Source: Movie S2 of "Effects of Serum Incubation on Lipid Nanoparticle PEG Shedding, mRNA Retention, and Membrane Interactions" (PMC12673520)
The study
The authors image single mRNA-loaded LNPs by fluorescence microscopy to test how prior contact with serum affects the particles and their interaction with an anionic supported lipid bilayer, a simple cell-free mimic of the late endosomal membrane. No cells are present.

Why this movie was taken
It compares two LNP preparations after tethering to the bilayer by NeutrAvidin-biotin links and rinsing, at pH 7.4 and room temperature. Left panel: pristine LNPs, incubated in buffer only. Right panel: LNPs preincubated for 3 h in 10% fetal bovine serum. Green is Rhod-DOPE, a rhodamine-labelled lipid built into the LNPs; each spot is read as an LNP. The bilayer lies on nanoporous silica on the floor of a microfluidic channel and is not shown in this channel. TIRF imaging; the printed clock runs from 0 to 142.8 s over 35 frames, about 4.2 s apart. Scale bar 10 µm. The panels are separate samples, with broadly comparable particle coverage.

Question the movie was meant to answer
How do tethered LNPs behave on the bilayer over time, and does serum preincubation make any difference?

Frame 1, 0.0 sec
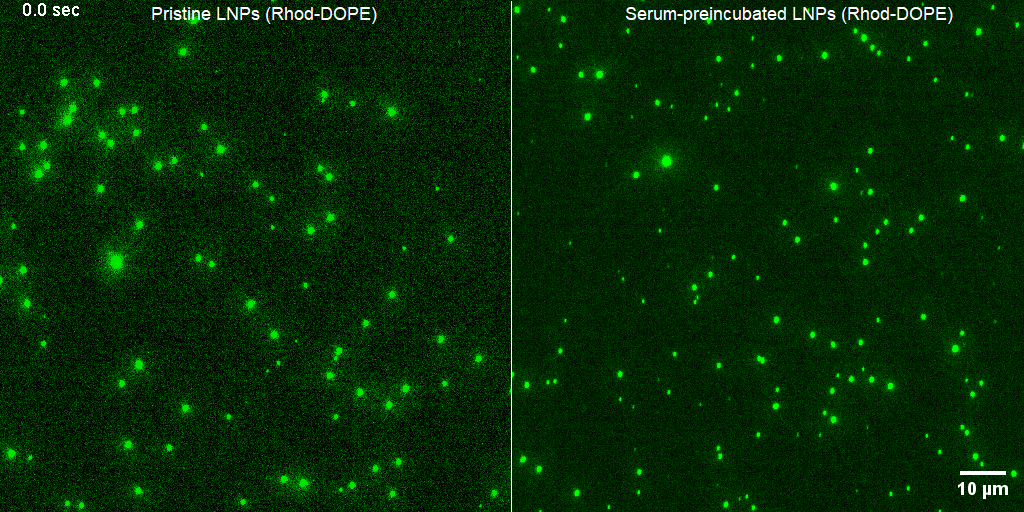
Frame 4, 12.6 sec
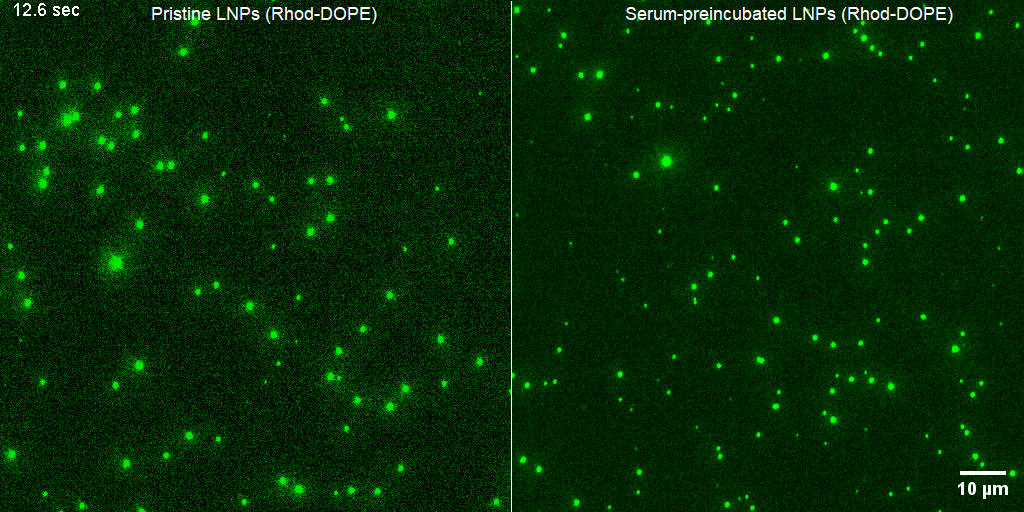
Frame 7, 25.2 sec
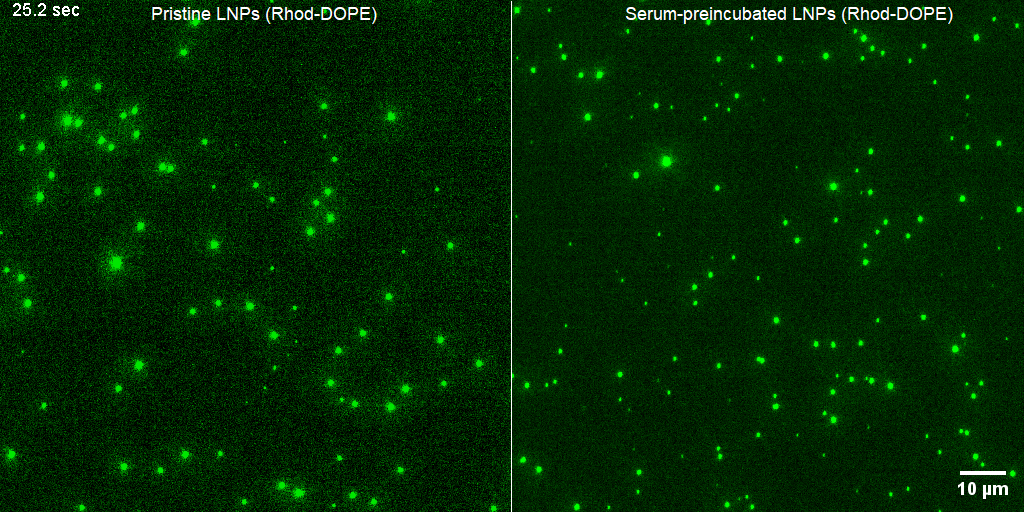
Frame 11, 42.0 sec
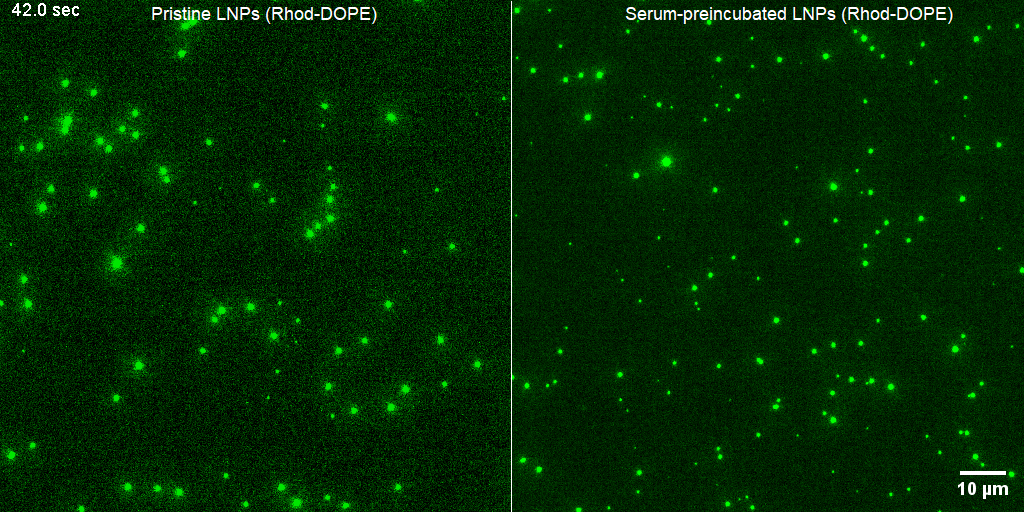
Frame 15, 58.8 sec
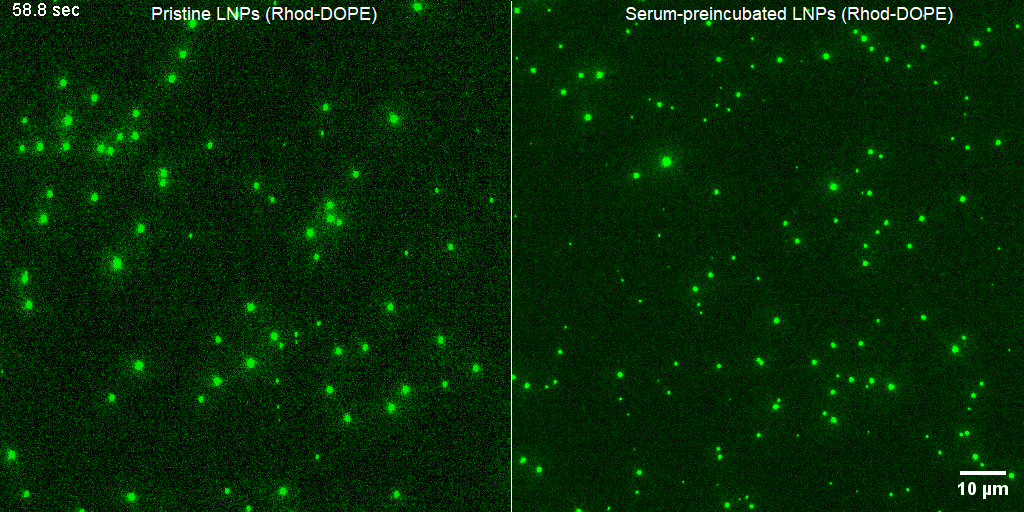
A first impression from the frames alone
The brightest pristine LNP loses about half its Rhod-DOPE signal while staying in place. Frames: its core and halo shrink progressively while its position holds. By my earlier estimate it ends a little under half its displayed signal, while most slow or fixed neighbours keep about 95%. The brightest serum-preincubated LNP keeps its halo by eye. Uniform bleaching therefore fits poorly. Inference: labelled lipid may leak into the bilayer through a hemifusion-like contact or monomer exchange without a fusion burst. A cluster could instead shed particles, or a large object could tilt or lift within the evanescent field. Slow lipid loss at pH 7.4 would matter because intact spots were taken to mean no exchange. Only one particle shows it, and its core is saturated on display.

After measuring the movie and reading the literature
A few mRNA-poor lipid particles fade in place
The brightest pristine particle does lose more than half of its lipid-dye signal in 2.4 minutes without moving, as do three other unusually dye-rich, mRNA-poor particles in one pristine recording, but whether lipid leaves or its dye is bleached is untested.

What cannot be settled comes first: nothing in these movies separates lipid leaving a particle from dye bleaching inside it. That needs the same field imaged with dark gaps, or raw data with an epifluorescence partner.

The observation itself holds. The brightest pristine particle in Movie S2 stays in place while its light drains away. Its core is clipped, so the clipped aperture (0.46) understates the loss; unsaturated rings end at 0.20-0.27 of their early value. The fall is smooth, tau about 84 s, without a step. Other pristine particles keep about 94%.

Registration gave the key context. The S2 panels are crops of the first fields of Movies S5 and S6 (NCC 0.84 and 0.88), where mRNA is shown in a second colour. The target is rich in labelled lipid but poor in mRNA for its brightness. It is not alone: 4 of 10 such bright, mRNA-poor pristine particles fall to 0.71 or less, 3 of 3 at pH 7.4 and 1 of 1 in a separate field at pH 6.5. In later, more acidic fields 0 of 6 do so, and in serum at pH 7.4 0 of 6 smoothly tracked ones do. All four come from one recording.

The mRNA signal falls less than the lipid signal but is not constant. At pH 7.4 it ends at 0.73, 0.73 and 0.88, against a loaded median of 0.95; at pH 6.5 it holds at 0.95. A height change or a cluster shedding LNPs is therefore unlikely, not excluded.

I slightly prefer faster light-started dye loss in atypical lipid-rich particles (about 40%) over real lipid transfer (about 33%). The target's decay is too fast to have run for many minutes before imaging, and the second-field particle was still bright when first imaged at 168 s. But that particle's slower decay could have begun earlier, and bleaching alone does not explain why serum and late-field particles hold. Nor does mRNA-poverty by itself predict fading (rho -0.01, n=129). The absence of a bright ring would mean little, since lipid diffusing at 3.2 µm²/s (paper) would dilute below detection.

The paper plots the mRNA-poor class (Fig. 1e); I found no report of its fading, and its fusion criterion is abrupt loss. Burst-like lipid release (PMC11363135) and empty LNPs (PMC9508184) are known. What is left as new is a slow fade in four atypical particles, of unknown cause; typical LNPs do not show it here.

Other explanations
1) Real slow lipid loss to bilayer or buffer without a burst, about 33%. For: smooth and selective; strong fading is confined to the first two fields (4 of 4, then 0 of 6 at 0.71 or less), as if fast leakers had emptied or the pH mattered (time and pH cannot be separated). Against: the target's fast decay at the start of imaging; no rise of labelled bilayer shown. No ring test was run; at D=3.2 µm²/s I estimate a leak ring near 1e-4 of peak, below this 8-bit display, so none could be expected.
2) Tilt, lift or height change in the evanescent field, about 12%. For: Cy5 also falls in all three pH 7.4 particles (linear trends -0.31±0.10, -0.42±0.09, -0.24±0.06), though bleed-through could add to this. Against: Rhod falls far more than Cy5, and in the pH 6.5 particle Cy5 is flat (-0.07±0.07) while Rhod falls to 0.55.
3) Cluster shedding LNPs, about 5%. No steps and none seen leaving at about 4 s spacing.
4) Uniform bleaching, drift, focus or display scaling, about 3%. Neighbours in the same frames hold; clipping hides the loss rather than creating it.
5) Other, such as changed dye quenching or particle shape, about 7%.

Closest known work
Nearest opened: PMC11363135 (opened by keyword), same group and assay: Rhod-DOPE leaves LNPs over a few hundred ms with a rising surround when pH falls. Same: lipid signal lost in place on a bilayer. Left as new: slow fading over minutes, already at pH 7.4, in 4 of 10 bright mRNA-poor pristine particles; cause unknown.
PMC9508184 (opened by keyword): an MC3 formulation contains 40-80% empty LNPs, so mRNA-poor lipid particles are expected; no fading in time.
PMC12673520 (source, opened): plots mRNA-poor outliers, not their fading.
PMC9798854 (not opened; abstract opening): stepwise LNP disintegration on a model membrane as pH falls.
One search for environment-dependent bleaching of rhodamine lipid gave no direct match in titles and openings.

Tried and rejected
Rejected as cause: clipping (unsaturated rings fall more), drift and focus (neighbours hold), stepwise loss (no step).
Went against my reading: brightness does not predict fading (serum brightest; S5 (402,158), 0.94, but saturated). mRNA-poverty alone does not: rho -0.01 in S5; weak in S6 (-0.31, n=241). Four dimmer mRNA-poor pristine particles range 0.74-1.30. Cy5 declines in all three pH 7.4 faders. (85,101) has a bright neighbour 11 px away that may contaminate it. Some loaded pristine spots also drop: (377,265) 0.66 with Cy5 0.61, (51,393) 0.71 with Cy5 0.55, (133,181) about 0.75. Both dyes fall together there and (377,265) and (133,181) drop abruptly, so I read them as pairs separating or tracking errors, not checked by eye. In S6, (169,463) 0.39 is an abrupt drop with a tracker jump and (443,394) halves but is dim and unstable.
Failed: a check gave no output; in a check one S6 segment errored and late S6 segments were sparse. pH of S5 frames 31-46 and 62-76 is inferred from the stated sequence.

